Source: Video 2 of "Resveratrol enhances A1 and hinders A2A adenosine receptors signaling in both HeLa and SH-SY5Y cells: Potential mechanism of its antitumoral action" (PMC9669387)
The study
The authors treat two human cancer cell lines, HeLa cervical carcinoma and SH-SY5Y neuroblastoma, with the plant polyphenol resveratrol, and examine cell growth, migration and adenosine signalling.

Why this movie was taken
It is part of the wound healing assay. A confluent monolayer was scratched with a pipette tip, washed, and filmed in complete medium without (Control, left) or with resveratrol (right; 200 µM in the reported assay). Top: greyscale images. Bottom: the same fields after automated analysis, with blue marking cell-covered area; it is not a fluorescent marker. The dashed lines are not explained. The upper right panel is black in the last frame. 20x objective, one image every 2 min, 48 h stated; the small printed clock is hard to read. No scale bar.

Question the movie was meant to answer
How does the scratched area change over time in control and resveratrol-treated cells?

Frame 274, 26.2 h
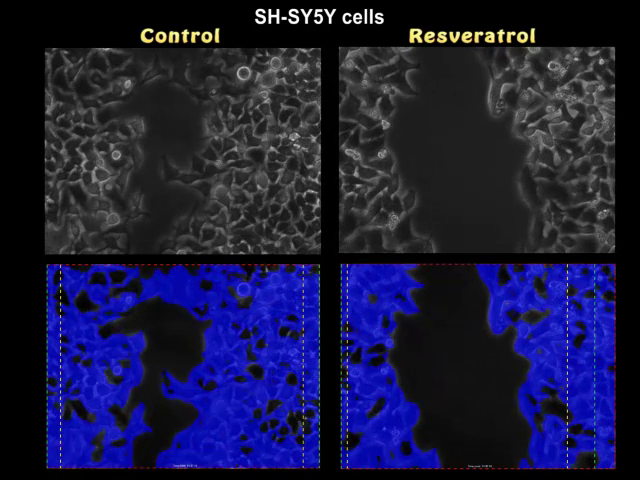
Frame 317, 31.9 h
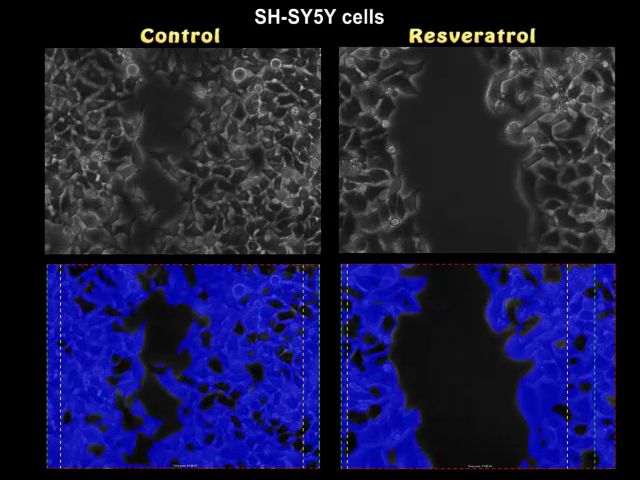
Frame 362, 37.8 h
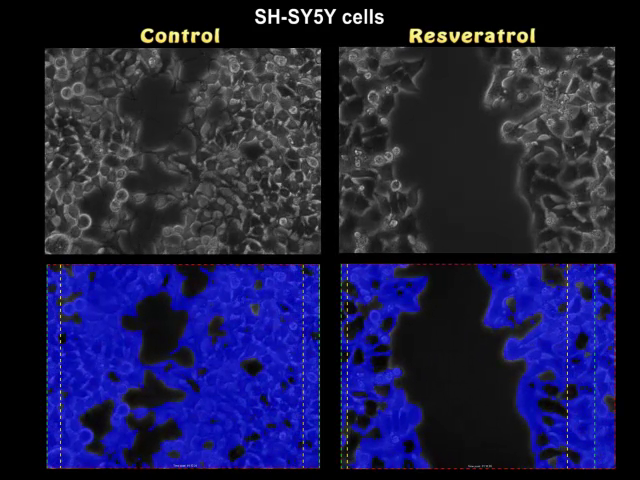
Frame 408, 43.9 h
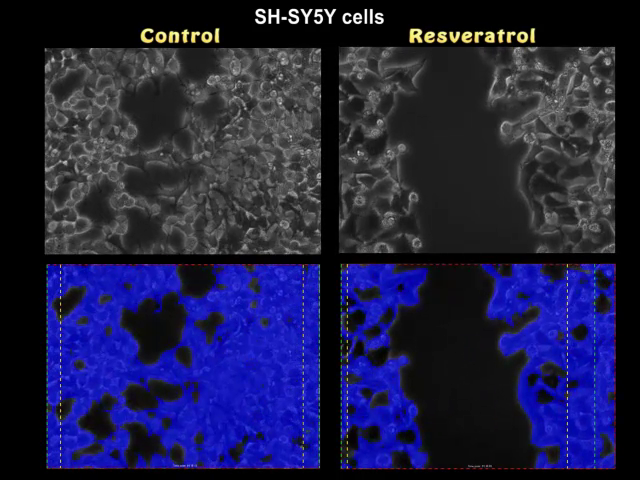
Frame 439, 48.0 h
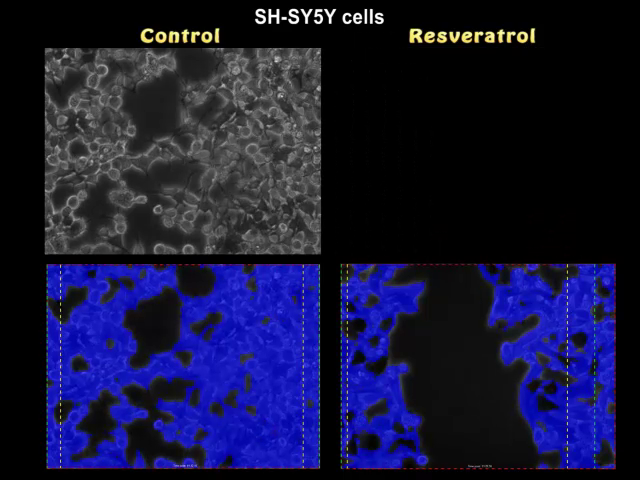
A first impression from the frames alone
A hole opens in healed territory from about 32-34 h and grows into a rounded pocket, long before the general reopening. Seen: a small elongated opening near the first bridge at about 31.5-34.2 h becomes wider through 37-42 h and is a large, smooth-edged, rounded gap at 48.0 h. The notes put most reopening at about 45 h and say the bridge elsewhere holds. Inference: the earliest healed zone may be weakly attached and pulled apart by contracting neighbours, and the rounded outline would fit a rim under tension. Thin cells lying in the dark area remain possible.

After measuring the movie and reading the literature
Late gaps open inside and outside healed scratch
In one untreated culture, five gaps open at about 35 to 41 hours in ground that cells had covered, two in recently healed scratch and three in earlier-healed or largely unwounded layer, so the reported gap is part of a general late loss of cover whose cause is untested.

The tests that would establish a cause came out against it or could not be run, so the cause stays open. Brightening of the layer does not predict where it opens, flow around the gap is inconsistent, and there is no membrane dye, recoil or cell count.

What is seen is narrower. In the untreated panel the two sides first meet near the top at roughly 25-27 h. Beside that bridge a gap at the image border grows from 153 px at 29.6 h to about 1,090 px at the end, turning from a slot into a rounded outline. Greyscale texture agrees for its core: bare at 16 h, cell-like at 27-30 h, bare again by 43 h. Drift, repeated frames and exposure do not explain it. But its footprint was never less than 27% uncovered, its cover was thin, and it may be the tip of an opening outside the field. The larger pocket below is mostly wound that never closed.

It is also not special in time or place. Of seven large gaps at 48 h, five lie in previously covered ground, and all five become half open between 34.8 and 41.4 h. Two are in ground healed at 21-23 h, one in ground healed at 9.5 h, two in largely unwounded sheet. Random placement of the same shapes overlaps recently healed ground as much in 28% of trials. The raw excess of 37-42% open in late-healed ground comes mostly from gaps that never closed.

Compaction remains a reasonable guess, at about 40%. Cells around the gap brighten from 43 to 77 grey levels as it grows. Against it, all 44 control tiles brightened but 13 opened and 24 closed, with no correlation (rho 0.05). The right flank brightens and closes while the left brightens and opens. The HeLa-labelled control brightens without net opening, and the resveratrol sheet brightens less yet opens more. Redistribution or loss of cells is not excluded.

The paper plots a late plateau and some loss of covered area, ends its fits at 30 h, and shows midline spots late in one montage; the passages read do not discuss them. The nearest opened paper describes compaction and retraction of fibroblast layers. What is left is a timed description from one field. More fields, a wider view and a membrane dye would decide it.

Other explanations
(a) Tip of an opening or unhealed wound above the field (about 25% as the main source of this gap). FOR: always on the border; mask slot from bridging; never under 27% uncovered. AGAINST: core had cell texture at 27-30 h, 88% of final area previously covered.
(b) Newly bridged ground specially weak (about 10% beyond thin cover). FOR: area healed at 18-30 h is 37-42% open at the end, against 10-15% elsewhere. AGAINST: with never-closed gaps removed 10.9% against 6.5-7.2%; random placement of the same hole shapes p=0.28; only 2 of 5 gaps lie there.
(c) Cells leaving or dying, or leftward-rightward redistribution of cells (about 25%; overlaps with compaction). FOR: right flank closes while left opens; round cells are seen on the left. AGAINST: no cells were tracked or counted; flow inconclusive.
(d) Thin cells still cover the gap (about 10%). AGAINST: core texture equals bare wound from 43 h. FOR: no membrane marker, and the lower part does not reach bare-wound texture.
(e) Rim tension rounding the gap: solidity 0.93 fits but is not a test.
(f) Focus or segmentation artefact: under 5% for the core.

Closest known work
Nearest, opened: PMC8478414, fibroblast monolayers compact between 24 and 48 h and retract on soft substrates, likened there to 'active dewetting' of MDA-MB-231 cells. Same: a cell layer becomes compact over a similar time. Differs: confined patterns or soft gel, no healed scratch, and here compaction is not shown to cause the gaps.
PMC13469578, opened: model, citing MDCK experiments, of persistent holes on soft or low-friction substrates. Same: holes in a covered layer. Differs: mechanism; substrate here presumably stiff.
PMC4309897, opened: closure and suspended bridges over non-adherent gaps. Differs: closure only.
PMC10514857, opened: scratch assay methods; no reopening in the passages returned.
PMC11525174, abstract only: rupture of stretched monolayers.
Left as new: only a timed description of late gaps in and beyond a healed scratch, in one field.

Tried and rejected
Largest smooth pocket as the reopened hole: rejected, mostly never-closed wound. Hole long before general reopening: rejected, another gap crosses half open at 34.8 h and left-flank uncovered area rises from 35 h. Recently bridged zone uniquely weak: not shown (p=0.28; 2 of 5). Local brightening predicts opening: not shown (rho 0.05, p=0.73). Outward flow: inconclusive. Greyscale threshold in the lower gap: insensitive. Searches for scratch reopening and monolayer holes gave no direct match.

